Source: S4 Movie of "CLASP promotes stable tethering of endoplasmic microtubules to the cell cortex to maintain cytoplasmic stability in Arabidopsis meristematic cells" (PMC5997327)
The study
The authors compare wild-type and clasp-1 mutant Arabidopsis roots by live confocal imaging and immunofluorescence, asking how endoplasmic microtubules (those running through the cytoplasm) relate to the cell cortex, the cytoplasm and the vacuoles.

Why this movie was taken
It is the drug test in wild-type plants, without the mutation. Living root-tip cells express GFP-TUB6 (grey), a tubulin marker that shows microtubules and, through unpolymerised subunits, the cytoplasm; vacuoles exclude it and appear dark. Left panel: mock control, 0.5% DMSO. Right panel: 50 µM oryzalin, a drug that depolymerises microtubules (treatments in the paper typically 30–60 min before imaging). Coloured outlines are the authors' traces, apparently one colour per individual vacuole region followed over time. Stated interval 4 s, total 120 s; no clock or scale bar is visible in the frames supplied. The exact cell stage is not given for the movie.

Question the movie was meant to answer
Do vacuole shape and the movement of the cytoplasm differ between mock-treated and oryzalin-treated root cells over about two minutes, and if so, how?

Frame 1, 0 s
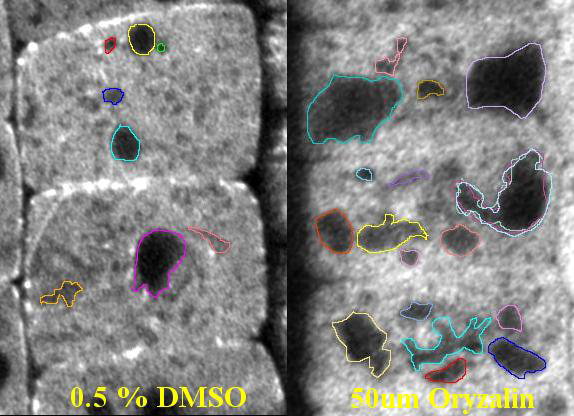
These are living Arabidopsis root-meristem cells, small and packed with cytoplasm. Work on root cells suggests that most of their vacuole structures may be interconnected, though this is not settled (PMC4384535), so several profiles in one optical section may belong to one vacuole. Rapid movements of the vacuole membrane in root cells depend on actin and accompany cytoplasmic streaming (PMC12583038). Endoplasmic microtubules could add a scaffold that positions vacuoles and restrains cytoplasm. Oryzalin tests this: it binds tubulin dimers and blocks their addition, so dynamic microtubules disassemble and GFP-TUB6 returns to the soluble pool.

In the DMSO cells, bright GFP-TUB6 spots line the cell faces, probably cortical microtubules or bundles cut across. In the lower cell a faint, bowed GFP-TUB6 line crosses one corner from end face to side face, probably a microtubule bundle running through the cytoplasm. Vacuoles are mostly small and compact, with one larger lobed one in the lower cell. The oryzalin cells lack such spots and lines, and their signal is blotchy and diffuse, as expected if polymer has been lost. Their vacuole profiles are more numerous, several of them curved or branched around tongues of cytoplasm, and fill roughly a sixth to a third of each cell's section, against about a tenth or less in DMSO.

That difference is already present when filming starts, so it may reflect the treatment. Magnification alone would not change the share of the cell that vacuoles fill, but cell age or focal depth could. One frame says nothing yet about movement.

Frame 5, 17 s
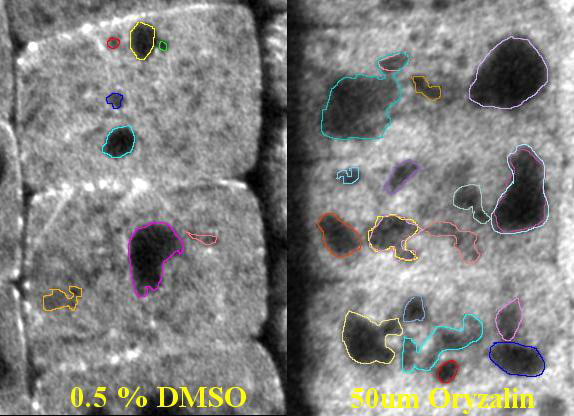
The oryzalin-treated cells are remodelling their vacuoles within seconds, while the DMSO cells mostly hold theirs in place. In DMSO, the small vacuoles shift only slightly and the large lobed one narrows and grows a side lobe, so the control cytoplasm is not static. The bowed GFP-TUB6 line across the lower cell's corner straightens by 17 s, as a microtubule bundle might if it came under tension or shifted within the section.

In oryzalin, the largest vacuole, in the top cell, joins its small neighbour as a hooked lobe at 8 and 12 s, then pinches to little more than a contact by 17 s. In the cell below, the curved vacuole's side lobe stays joined by a neck until 12 s and is a separate profile by 17 s. Nearby, a small round profile disappears as its larger neighbour gains a hooked lobe in the same place, suggesting the two joined. In the lowest cell, one vacuole comes to cup a tongue of cytoplasm. Necks may break, or merely thin or leave the focal plane, so one slice cannot establish fission or fusion.

If the microtubules are largely gone, something else drives this, probably actomyosin-powered cytoplasm pushing on pliable vacuole membranes. The contrast fits microtubules acting as a restraint, though cell age could still contribute.

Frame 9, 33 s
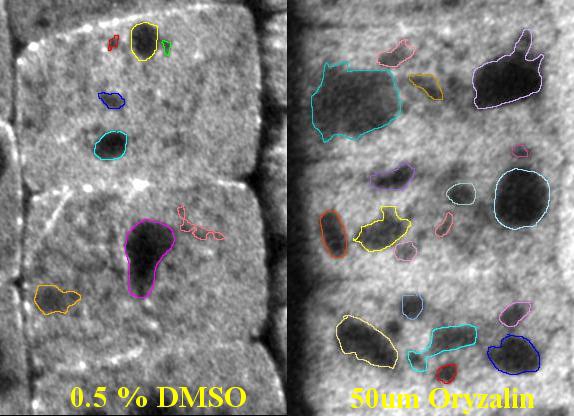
In the oryzalin cells, vacuole profiles join and part too readily for each change to be a lasting fusion or fission. In the lowest cell, two neighbours share a broad neck at 21 and 25 s, then are separate again by 29 s. The curved vacuole's side lobe, separate at 17 s, is tied back by a thin neck at 21 s and free again at 25 s. The hooked lobe I suggested had merged by 17 s is apart again at 21 s, so that joining was at best transient. Lobes of one connected vacuole, sliding through the optical section, would explain this reversibility most simply.

The vacuoles' outlines also change: the formerly curved one loses its upper lobe by 25 s and its body rounds up, perhaps as membrane tension relaxes after a pull ends, while another extends a narrow finger from 29 s, probably drawn out by moving cytoplasm.

The DMSO vacuoles are calmer but not fixed. One small vacuole has drifted about half its own width since filming began, the lobed one becomes club-shaped, and a thin, faint profile beside it changes course and briefly breaks into fragments.

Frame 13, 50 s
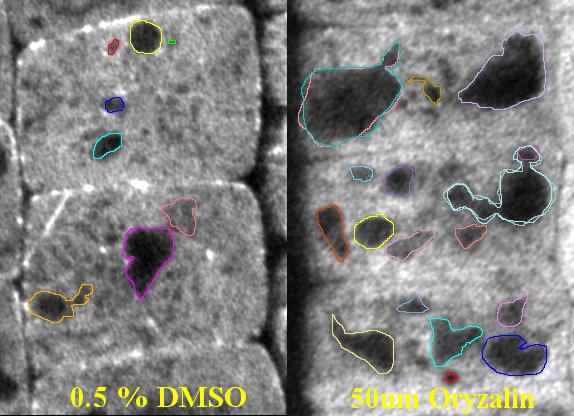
The oryzalin-treated cells now show more of their vacuole profiles linked. The large round vacuole pushes an arm toward a small neighbour at 41 s and looks smooth again at 46 s, just as the neighbour extends a lobe of its own. By 50 s a curved bridge joins the two, and a short neck links the large vacuole to another small profile. In the cell above, the biggest vacuole likewise gains a necked lobe where a separate profile had been. New fusion is possible, but narrow bridges of an already continuous vacuole moving into the section would also explain the on-off arm.

Other vacuoles are drawn into three arms or a pointed tail, while one loses its lobe and rounds up. This suggests local pulling and release, probably by actomyosin-driven cytoplasm, rather than uniform swelling.

The DMSO vacuoles stay near their places, yet one extends a side tail from 41 s and the club-shaped one tapers. Control membranes therefore deform too; the oryzalin difference is one of extent, as expected if microtubules restrain movement.

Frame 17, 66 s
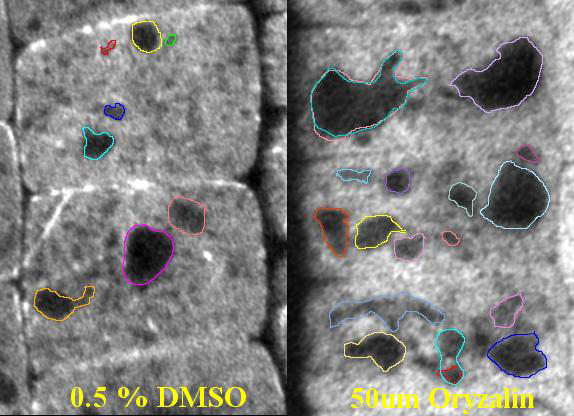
The oryzalin-treated cells make and lose vacuolar links within seconds, so the greater linkage I noted at 50 s was not a lasting trend everywhere. The large round vacuole keeps its bridge at 54 s but lacks it by 58 s, when its former partner has rounded up. In the lowest cell, a small profile lengthens into a tubule, joins the vacuole beneath it at 62 s and is separate at 66 s, still with a spike pointing toward it. Another pair joins only at 62 s. Two connections do persist: the largest vacuole keeps its necked lobe, and a link formed at 54 s holds while its three-armed vacuole narrows to a dumbbell. Flexible lobes of a connected vacuole, probably drawn out by actomyosin-driven cytoplasm and passing through the section, explain this better than repeated fusion and fission.

The DMSO vacuoles reshape and also move. The tapered one rounds by 66 s and its neighbour becomes compact, so shape relaxation does not require oryzalin. The vacuole with the side tail has darkened since the early frames, as if more of it had slid into the section, and one small vacuole is now about its own width from where it began. The stronger contrast is in how far lobes extend and how often profiles join.

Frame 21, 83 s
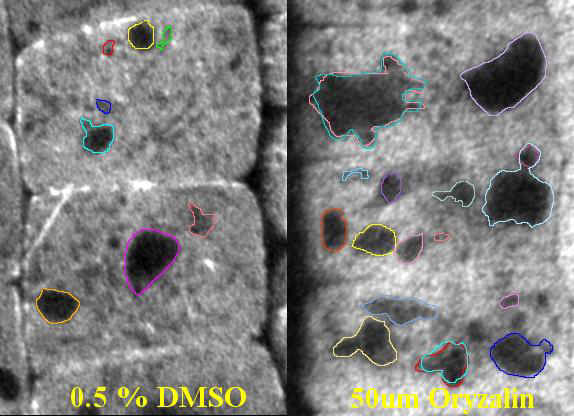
The oryzalin-treated cells keep pulling vacuole lobes out and letting them go, in directions that differ between neighbours. In the middle cell, one vacuole loses its tail by 70 s, extends another from the opposite side at 74 s, and is compact again by 79 s. Uniform streaming would not readily reverse a tail like this; brief local forces, probably from actomyosin, fit better.

In the lowest cell, two profiles join at 70 s and part by 74 s, leaving a spike on the larger one that shortens by 79 s and is gone at 83 s, as expected of a membrane tether relaxing. The smaller partner stays shrunken, either drained into its neighbour or lying mostly out of plane. The long tubule loses nearly half its visible length between 79 and 83 s. The dumbbell pair stays joined while compacting into a lobed body, so some continuity lasts. The largest vacuole's upper lobe is detached at 74 s and rejoined at 79 s, and the large round vacuole gains a neck to the small profile above only at 83 s.

The DMSO vacuoles also deform: one loses its tail by 70 s, the largest regains a point by 74 s and keeps it through 83 s, and a third shrinks, yet their positions change little.

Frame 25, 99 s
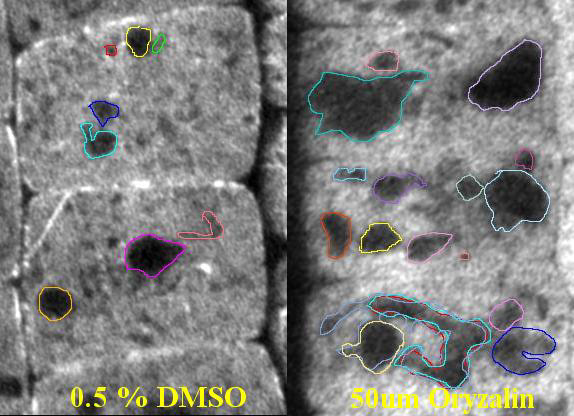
The lowest oryzalin-treated cell briefly reveals how connected its vacuoles may be. At 87 s its long tubular vacuole bends down toward the lobed one while the rounded vacuole at the far side sends up a necked lobe; by 91 s narrow bridges link nearly all of them. Most have gone by 95 s, but by 99 s the tubule and lobed vacuole form one hooked body around a tongue of cytoplasm, and a cleft indents the rounded vacuole. Several fusions undone within 4 s seem unlikely, so this strengthens the case for a continuous, flexible network moving through the section, probably driven by actomyosin.

Elsewhere in oryzalin, the largest vacuole's upper lobe is separate from 87 s onward, while a small vacuole regrows a long tail by 95 s and loses it by 99 s.

The DMSO vacuoles still deform locally: one loses and regains an arm, another thins into a bent strip, and the largest shifts its taper sideways. None builds a comparable network in this section.

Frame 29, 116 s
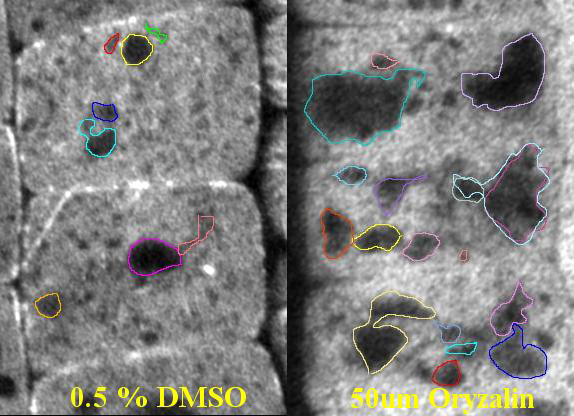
The oryzalin-treated vacuoles switch partners, as expected of a flexible network. In the lowest cell the hooked body breaks up by 103 s, and its tubule, briefly separate, joins the vacuole beneath it by 108 s and stays attached as a curved arm through 116 s. The lobed remnant separates into two smaller profiles by 112 s. The cleft vacuole at the far side fills out by 108 s, is indented again at 112 s, then raises a neck toward its neighbour.

In the cell above, the large round vacuole links with both small neighbours by 108 s, becomes angular, and pales inside by 116 s, as if part of it were thinning or leaving the section. The top cell's teardrop vacuole bends into an L. Angular outlines suggest membrane being pulled or pressed locally, probably by actomyosin-driven cytoplasm. The longer-lasting links could include real fusion, which one section cannot exclude.

The DMSO vacuoles remain near their places: the largest rounds from tapered to oval, its strip-like neighbour reaches it at 116 s, and another shrinks and pales from 112 s, probably sliding out of the section. Control vacuoles therefore make contacts and reshape too, but they build no such branching assemblies here. The difference is consistent with microtubules restraining vacuoles, without showing it.

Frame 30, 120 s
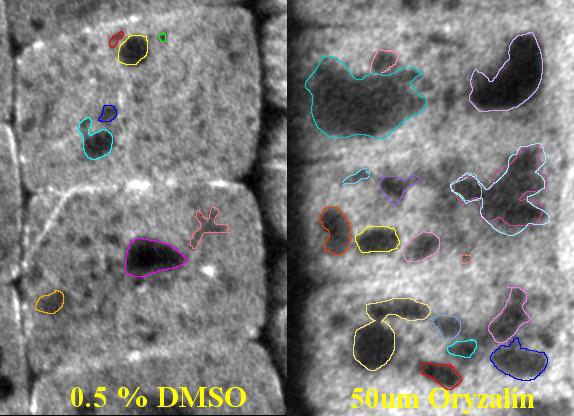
The oryzalin-treated vacuoles end the movie still yielding to local forces and relaxing. In the lowest cell, the angular body under the tubule rounds up within 4 s as their neck thins but holds, and the far vacuole's raised neck shrinks to a stub. Rounding fits tension released from a soft membrane. In the middle cell, the large vacuole keeps its small partner while cytoplasm deepens a cleft in its opposite side; nearby, two touching profiles separate. The top cell's L-shaped vacuole becomes a crescent.

The DMSO cells also remodel: the largest vacuole regains its taper, and its strip-like neighbour separates and branches, though that faint profile is hard to trace. Branching is therefore not unique to oryzalin.

Over two minutes, most control vacuoles stayed near their sites, but one small one drifted by its own width, further for its size than the largest oryzalin vacuoles. What sets the oryzalin cells apart is larger, more branched vacuoles whose lobes link and part. That fits endoplasmic microtubules restraining vacuoles and cytoplasm probably driven by actomyosin, but actin was not tested here, and differences in cell age or focal depth remain possible.

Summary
In these root-meristem cells, soft vacuoles share crowded cytoplasm with microtubules and, as known from other root work, actin-dependent force (PMC12583038). GFP-TUB6 shows bright cortical spots in the DMSO cells throughout, plus one line, probably a microtubule bundle, that crosses a cell corner, straightens by 17 s and persists to 120 s. The oryzalin cells show only diffuse, blotchy signal, consistent with polymer loss before filming.

The DMSO vacuoles deform modestly. The largest is lobed at 0 s, club-shaped at 33 s, rounded at 66 s and tapered at 99 and 120 s. One small vacuole drifts about its own width by 66 s, and another darkens by about 60 s and pales again after 103 s, as if sliding through the section. The control vacuoles are not locked in place.

The oryzalin vacuoles extend and withdraw lobes and exchange contacts within seconds. The largest takes in a small neighbour at 8–12 s, lets it go by 21 s, and holds it from 50 to 70 s. The curved vacuole separates from its side lobe by 17 s and rejoins it at 21 s, at 50–54 s and from 108 s. In the lowest cell, links spread at 87–91 s, a hooked body forms by 99 s, and its tubule joins the vacuole beneath it from 108 s. Pulling and release of a flexible, partly connected network, probably by actomyosin, explains this best.

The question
The movie answers partly. Vacuole shape differs, already at 0 s: oryzalin profiles are more numerous, often larger and more branched, and fill roughly a sixth to a third of each cell's section against about a tenth or less in DMSO. Their links form and break more often.

Movement differs less clearly. Cytoplasmic movement is only inferred from displaced vacuole membrane. More membrane moves in oryzalin because there is more vacuole, but per length of outline the frame-to-frame displacement is similar in the DMSO cells and two oryzalin cells, and roughly a third higher only in the lowest oryzalin cell. Tails reverse locally rather than following steady streaming.

This fits endoplasmic microtubules restraining vacuole shape and contacts. However, a few cells, unknown stage, different cell proportions, possible differences in depth, and no frames before treatment prevent firm attribution to microtubule loss. A single optical section cannot separate fusion from out-of-plane movement.

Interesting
1. Oryzalin vacuole links form and vanish within about 4 s, and the bridges at 91 s and the bend of the connecting arm at 99 s look paler than the vacuole bodies. They may be thin tubules of a continuous vacuole, only partly filling the section. Moderately confident. Fast volume imaging with a tonoplast marker, plus photobleaching of a luminal dye, would test continuity.

2. The main bodies of the largest oryzalin vacuoles stay within about a quarter of their width of their original sites from 0 to 120 s while their lobes move, whereas a small DMSO vacuole drifts by its whole width. Vacuole size and crowding, the nucleus or actin may hold the large ones, so loss of microtubules does not simply set vacuoles adrift. The observation is fairly secure, the cause a guess. Latrunculin B with and without oryzalin, while tracking vacuole centres of matched size, could separate anchoring from driving force.

3. In the lower DMSO cell, the oblique GFP-TUB6 line is bowed and faint at 0 s, straight by 17 s, nearly twice as distinct by 58–66 s, and persists to 120 s. It could be a microtubule bundle assembling and coming under tension, or one drifting into focus. Moderately confident that it is a microtubule bundle, low confidence in the cause. Volume imaging with a plus-end marker such as EB1 would distinguish growth from drift.

